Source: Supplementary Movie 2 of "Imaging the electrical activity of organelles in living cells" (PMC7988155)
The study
The authors adapt a hybrid voltage sensor (hVoSorg) to follow the membrane potential of organelles in living cultured cells. A fluorescent protein anchored to the organelle membrane is the donor; DPA, a non-fluorescent, negatively charged molecule that moves across the membrane with voltage, quenches it.

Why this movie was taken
It tests the response of lysosomes to rapamycin, an mTOR inhibitor. One cell expressing hVoSorg is shown, probably a HEK293 cell with Lamp1-EGFP on the cytoplasmic side of the lysosomal membrane (the movie description does not name the cell line or marker). Single panel, epifluorescence. Pseudocolour shows ΔF/F, the fractional change in fluorescence from baseline; no colour key is given. With this probe a fall in fluorescence is read as depolarization and a rise as the opposite. Rapamycin was added in frame 10 (5 µM in the paper's experiments). 311 frames; voltage imaging was generally acquired at 10–20 Hz, but the interval between movie frames is not stated. No clock or scale bar is seen.

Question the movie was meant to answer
Does the ΔF/F signal change after rapamycin is added, and if so where in the cell, when, and for how long?

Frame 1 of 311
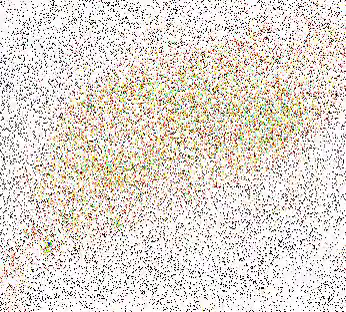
The cell is at its pre-drug baseline, with rapamycin still nine frames away, and its lysosomes show no coordinated voltage change. Across the elongated cell body, ΔF/F is a pixel-by-pixel mix of values with no coherent region of rise or fall, so it mainly reports noise in a dim fluorescence signal. Individual lysosomes cannot be made out. A compact cluster stands out at one tapering end, possibly a bright lysosome or group of lysosomes that has shifted, but one frame cannot separate movement from voltage.

Lysosomes are known to maintain an acidic lumen with the V-ATPase proton pump, while channels for Na⁺, K⁺, Ca²⁺ and Cl⁻ set the membrane potential, usually with the cytosol negative to the lumen. If the donor here is Lamp1-EGFP, it sits on the cytosolic face. Depolarization would draw negative DPA toward that face, quenching EGFP and lowering fluorescence.

The lysosome surface is also where mTORC1 senses nutrients. In other work, active mTOR helps keep two-pore Na⁺ channels closed, and rapamycin has been reported to open TRPML1 directly. The experiment therefore asks whether rapamycin releases cation flow out of the lumen, which would depolarize the lysosomes and lower ΔF/F.

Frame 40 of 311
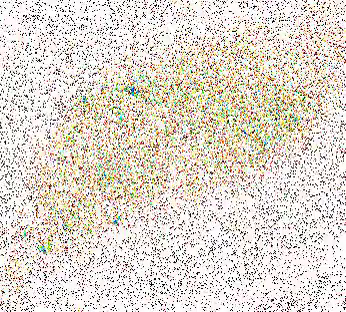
Rapamycin has now been present for about 30 frames, and the first local changes have appeared, while the cell as a whole has barely shifted. A compact patch along one flank of the cell stands out by frame 27 and persists to frame 40. A smaller spot on the opposite flank is strongest at about frames 25 to 30, then flickers. Most of the cell body remains a noisy mix, with at most a slight drift toward the values seen in these patches.

The patches are probably lysosomes or small clusters of them. This movie has no colour key, but the same paper's digitonin movie carries one with what looks like the same palette, and it places these values at the low end. The foci therefore most likely mark falling fluorescence, which this probe reads as depolarization, perhaps as cation channels open. Lysosomes also travel along microtubules, and one leaving its baseline position would lower ΔF/F by itself.

The focus at the tapering end argues for caution. It was present in the first three frames but gone by about frame 4, before the drug, then returned by frame 18 and was deepest near frame 26, so at least one such site fluctuates without rapamycin.

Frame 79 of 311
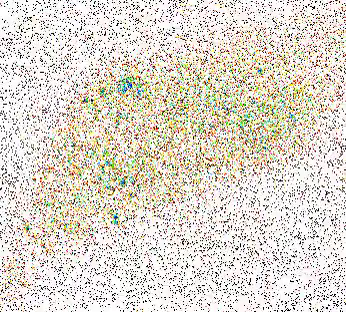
The lysosomal signal is now shifting beyond the isolated foci, with two broad zones drifting gradually toward the values of the early patches. One lies in the cell half away from the tapering end, the other in the interior closer to that end. Both are faint at frame 40 and clearer from about frames 66 to 79, when small foci also appear in the second zone. The flank patch persists and spreads, gaining small neighbours toward the tapering end, so it is not a passing flicker.

The zones are probably crowded lysosomes blurred together by epifluorescence. A slow, uneven spread would fit cation channels opening in more lysosomes as rapamycin takes effect. Simple uniform bleaching fits less well, because the region between the flank and the interior zone, possibly over the nucleus, stays at its baseline value. Lysosomes gradually leaving their baseline positions could also produce the change, and no untreated cell is shown for comparison.

Individual sites do not change in step: the focus at the tapering end fades after about frame 55 and is near baseline by frames 73 to 79, while the opposite-flank spot weakens and then returns. Lysosome movement may explain these, although separate voltage changes that recover would look similar.

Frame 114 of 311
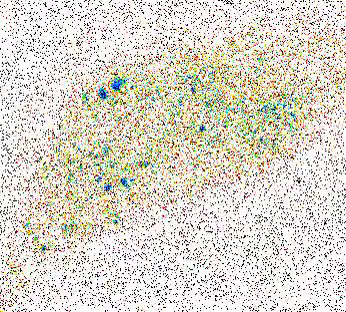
The lysosomal response is becoming more punctate and stronger, as expected if the change arises at individual lysosomes or small clusters. The flank patch becomes a short chain by frames 91 to 97, then two compact foci that strengthen to frame 114 as the rest of the chain fades. The interior zone nearer the tapering end gathers into a few foci, clearest from frame 108, while scattered foci emerge in the far half from about frame 97, over a broad zone that changes little.

Lysosomes could be changing voltage at different times as rapamycin takes hold, perhaps because channel content or luminal ions vary between them. The shifting flank foci suggest movement also contributes: a lysosome leaving its baseline position lowers ΔF/F there without any voltage change. Bleaching could also stand out most at bright lysosomes. A spot near the tapering end returns by frame 85 and persists, whereas the opposite-flank spot weakens after frame 85, so the response remains unsynchronized.

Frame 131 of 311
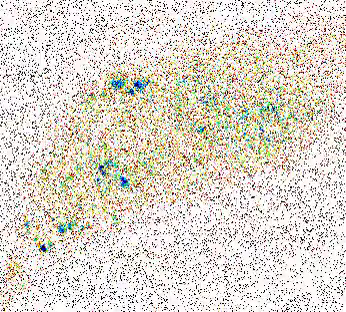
The lysosomal response is still local, and it now strengthens most steadily near the tapering end. The spot there intensifies in place from frame 114 to 131, and a neighbouring patch slightly farther into the cell grows alongside it from about frame 117. Growth at a fixed position fits a sustained voltage change in a lysosome or small cluster, although an organelle slowly drifting out of its baseline position could leave the same deepening fall.

Elsewhere the active sites turn over. On the flank, the focus nearer the tapering end fades by frame 125 while a new one builds on the other side of its persistent partner. In the interior cluster, one focus holds, another fades and a third emerges. Lysosomes probably shift along microtubules here, but separate organelles changing and recovering at different times would look similar. Transport should leave a rise where a lysosome arrives to match the fall where it left. None appears, but resting cell values already sit near the top of the display range, so rises would be largely cut off. The far half keeps its diffuse shift without a clear further increase, so no cell-wide wave is seen.

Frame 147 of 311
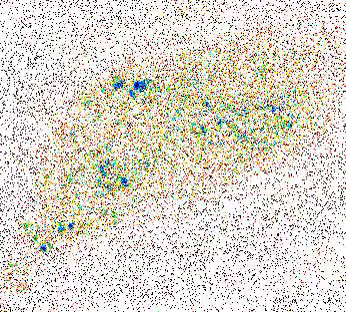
The lysosomal response is now sustained at its established sites while it goes on spreading in the far half. Both flank foci, the spot near the tapering end and one interior focus persist from frame 131 to 147, varying in strength without a shared rhythm. The patch beside the tapering-end spot now resolves into two neighbouring foci, probably separate lysosomes or small clusters.

In the far half, several small foci recur at nearly the same places from about frame 134, so the diffuse shift there now has some local structure and the total affected area keeps growing. More lysosomes may be crossing the noise level as their voltage changes, though slight refocusing could also sharpen them.

This stability favours a lasting change, such as cation channels staying open, over organelles merely passing through, but lysosomes that left their baseline positions early and stayed away would also leave fixed foci. The opposite-flank spot flares near frame 136 and fades by 139, too briefly to count as part of the sustained response.

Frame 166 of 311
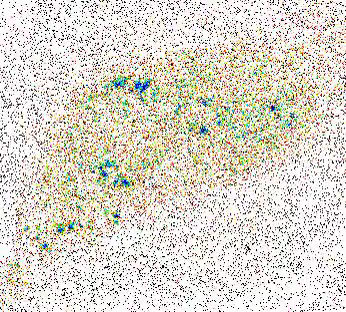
The lysosomes are holding their altered signal some 156 frames after rapamycin, with no sign of a return to baseline. Both flank foci, the pair beside the tapering-end spot and the main interior focus all persist from frame 147 to 166. The neighbouring interior patch also stays, so that cluster now has at least two lasting active sites.

The clearest addition is on the opposite flank. A faint patch there strengthens in place from about frame 157 and is a compact focus by 163 to 166. If it is the spot that flared near frame 136, its lysosomes may now be joining the sustained response, but a lysosome leaving that place would look similar.

In the far half, the same few foci recur but rise and fall individually. Lasting, site-by-site change fits cation channels remaining open in some lysosomes, perhaps those with more channels. Uniform bleaching alone would not pick out separate sites while the cell between them stays near its baseline.

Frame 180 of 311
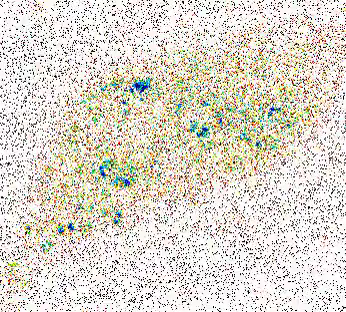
The lysosomes keep their altered signal, and more sites in the far half of the cell now seem to be joining in. There, the strongest focus broadens from about frame 168 and gains a close partner that is still present at frame 180. Small foci also recur from about frame 173 along the side of this zone nearer the opposite flank, where only diffuse signal was seen at frame 166. Lysosomes there may be depolarizing later than their neighbours, though organelles departing at different times could give the same pattern.

On the original flank, the focus nearer the tapering end weakens from frame 168 but remains detectable, while its partner stays strong. Either some lysosomes there are recovering or fluorescent organelles have moved back into that place, so a maintained cell-level response need not mean that every site is held.

The interior pair and the pair beside the tapering-end spot persist, as does the opposite-flank focus, with fluctuations. The tapering-end spot itself fades by frame 171, returns by 178 and weakens again. Bleaching alone would not produce such reversals, but movement or noise could.

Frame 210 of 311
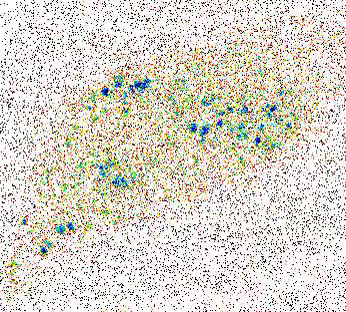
The lysosomal response is still being maintained and is involving more sites, most clearly in the far half of the cell. There, foci near the opposite flank persist from frame 180, and several more stand out between frames 200 and 210, turning much of the diffuse zone into a field of discrete spots. Probably more lysosomes are crossing the noise level as their voltage change builds, though lysosomes gradually leaving their baseline positions could also do this.

On the original flank, the persistent focus holds while the chain toward the tapering end returns from about frame 190 and becomes distinct foci by 205 to 210. The tapering-end spot also regains strength from frame 190. These recoveries could be lysosomes changing voltage again or moving.

The opposite-flank focus fades at about frame 190 and is near baseline by 202 to 210, so it did not join the sustained response as I suggested at frame 166. The interior pair persists but looks weaker by frame 210, so sites remain independent.

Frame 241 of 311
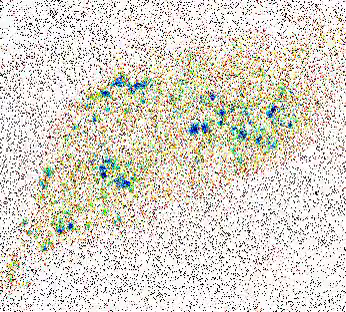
The lysosomes keep their altered signal some 231 frames after rapamycin, and the response now looks more like a plateau than a continued build-up. The pair of far-half foci nearest the cell centre holds throughout. A focus toward the outer end of that zone is stronger by frames 236 to 241, while several neighbours fluctuate without a common trend. The interior cluster regains strength from about frame 225, so its weakness at frame 210 was not the start of a lasting recovery.

The flank chain persists but redistributes: its member nearest the tapering end weakens after frame 231 as the middle one strengthens. The tapering-end spot also weakens after frame 220. A faint patch appears by frame 236 along the same margin between them, too recent to call sustained.

A plateau with local exchange would fit cation channels staying open in many lysosomes while individual organelles shift position or vary in voltage. Bleaching could help maintain the average change, but would not by itself explain these reversals.

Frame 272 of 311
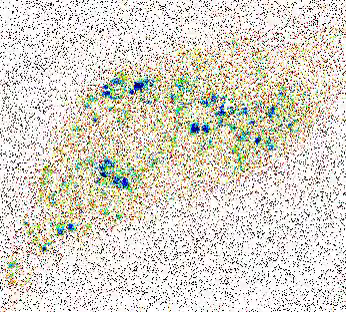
The lysosomal response resumes its build-up some 262 frames after rapamycin, after the near-plateau before frame 241, and there is no general recovery. The far-half pair nearest the cell centre, the interior cluster and the pair beside the tapering-end spot all hold their places or deepen, while the area of altered signal grows by roughly a fifth between about frames 245 and 275, mostly in the far half. Such long persistence at fixed sites, with continued recruitment, would fit lysosomes kept depolarized by open cation channels as more join them. Lysosomes slowly dispersing from their baseline positions would also accumulate such sites.

The exchange continues around these stable sites. In the far half, foci between the central pair and the original flank become more distinct from about frame 251 and last to 272, the outer focus holds with fluctuations, and foci near the opposite flank are deeper than at frame 241. The strongest flank focus becomes more compact. The marginal patch near the tapering end peaks at about frames 242 to 246, then weakens by frame 258 but remains above noise to 272, so that part of the cell is now involved too. Lysosomes probably shift locally or vary in voltage independently, since no cell-wide change accompanies these reversals.

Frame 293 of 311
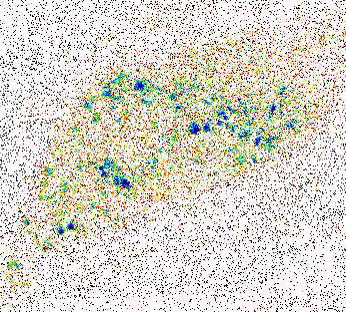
The lysosomal response is still spreading some 283 frames after rapamycin, with no cell-wide recovery. The far-half pair nearest the cell centre, the strongest flank focus, the interior cluster and the pair beside the tapering-end spot all hold from frame 272 to 293, so any voltage change at these sites is long-lasting. Cation channels that stay open could sustain it, although lysosomes that have left their baseline positions would leave lasting falls as well.

New sites are added around them. The flank chain extends farther toward the tapering end, where a focus deepens from about frame 282, and weak foci appear between the flank and the far half at about the same time, so the altered region is becoming more continuous. In the far half, foci between the central pair and the original flank stay distinct and weaken only slightly by 293, while a focus near the outer end recurs from about frame 283. The marginal patch holds at a low level.

The tapering-end spot dims again by frame 293, although its neighbouring pair does not. Such separate behaviour probably reflects local lysosome movement or independent voltage changes, as cell-wide bleaching alone would not dim one site's response while sparing its neighbours.

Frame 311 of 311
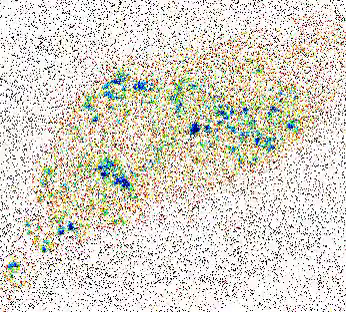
The lysosomes end the movie still in their altered state, about 301 frames after rapamycin, with the affected area still growing and no cell-wide recovery. The strongest far-half focus, the interior cluster and the pair beside the tapering-end spot hold throughout. The patch along the margin near the tapering end regains strength from about frame 296, and a focus at the extreme tip becomes distinct by about frame 308, so the response now reaches the whole length of the tapering half. The tapering-end spot also returns from frame 296, so its dimming at 293 was another fluctuation. On the flank, the middle of the chain strengthens after frame 300 as a neighbouring member weakens, and the far-half focus's smaller partner is weaker by 311, again suggesting local movement or independent voltage changes.

Overall, ΔF/F changes at scattered lysosomal sites within about 30 frames of rapamycin, then spreads and deepens to the last frame, with a lull at about frames 211 to 240; individual sites level off while new ones join. The foci most likely mark falling fluorescence, judging by the key on the paper's digitonin movie, so the simplest voltage reading is lasting depolarization, probably through cation channels that stay open while the drug is present. Cell regions without foci stay near baseline, which makes uniform bleaching a poor explanation. Lysosomes leaving their baseline positions remain a real alternative, and without an untreated cell this movie cannot establish rapamycin as the cause.

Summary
Lysosomes acidify their lumen with the V-ATPase, while ion channels help set their membrane potential. From other work, micromolar rapamycin opens TRPML1 directly, without needing mTOR, and did not activate TPC2 in patch recordings (PMC6528971), although active mTOR does help keep two-pore channels closed. Cation efflux from the lumen would depolarize the membrane, drawing DPA to the cytosolic face and quenching the donor. Before the drug, the cell shows mostly noise plus one brief focus near its tapering end. After rapamycin at frame 10, a flank patch appears by frame 27 and two broader zones shift by frames 66–79. The change becomes punctate and stronger by frame 114, then keeps recruiting sites, especially in the far half, to frame 311. Individual foci level off, fade or return, but the affected area grows by about half again between frames 215 and 305. The foci are probably lysosomes or small clusters. Channels that stay open could hold them depolarized; lysosomes leaving their baseline positions could contribute. Cell regions without foci stay near baseline, so uniform bleaching is a poor explanation.

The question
Mostly answered. ΔF/F changes after rapamycin at scattered foci along one flank, in the interior, near the tapering end and across the far half. The cell's mean signal is flat through about frame 20; the first persistent focus is visible by frame 27, about 17 frames after addition. The response builds to the end, about 301 frames after addition, with a lull at about frames 211–240 and no general recovery. Frames 1, 114, 166, 241 and 311 show this best. Elapsed time is unknown because the frame interval is not given. The paper's digitonin movie carries a key with what looks like the same palette, and it puts the foci at the low end, so they most likely mark falling fluorescence, read as depolarization. Its 0–255 scale gives no ΔF/F size. Digitonin also produces slowly accumulating, punctate falls, so the pattern is not specific to rapamycin. Without an untreated or vehicle-treated cell, rapamycin cannot be established as the cause.

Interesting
First, neighbouring sites behave differently: the pair beside the tapering-end spot holds from frame 147 while the spot itself fluctuates. Lysosomes may differ in channel content or luminal ions. I am confident of the difference, not its cause; tracking lysosomes with a voltage-insensitive second label, with and without DPA, would separate voltage from movement.

Second, only falls are seen. If lysosomes were moving, each fall should be matched by a rise where the organelle arrived, but resting cell values already sit near the top of the display range and rises would be cut off. The near-continuous interior cluster at frame 311 is therefore unlikely to be lysosomes gathering there, which should brighten it; more members depolarizing or leaving fits better. In U2OS cells, four hours of 20 nM rapamycin did not change lysosome organization (PMC7078236), though dose, time and cell differ here. Confidence is moderate; the raw fluorescence or a rescaled display would test it.

Third, the tapering-end focus exists in the first frames, is gone by about frame 4, before rapamycin, and returns by 18. It could reflect spontaneous voltage change or movement. The later fluctuation is clear, the pre-drug one rests on three noisy frames; long pre-drug recordings, with TPC or TRPML1 blockers, would help.

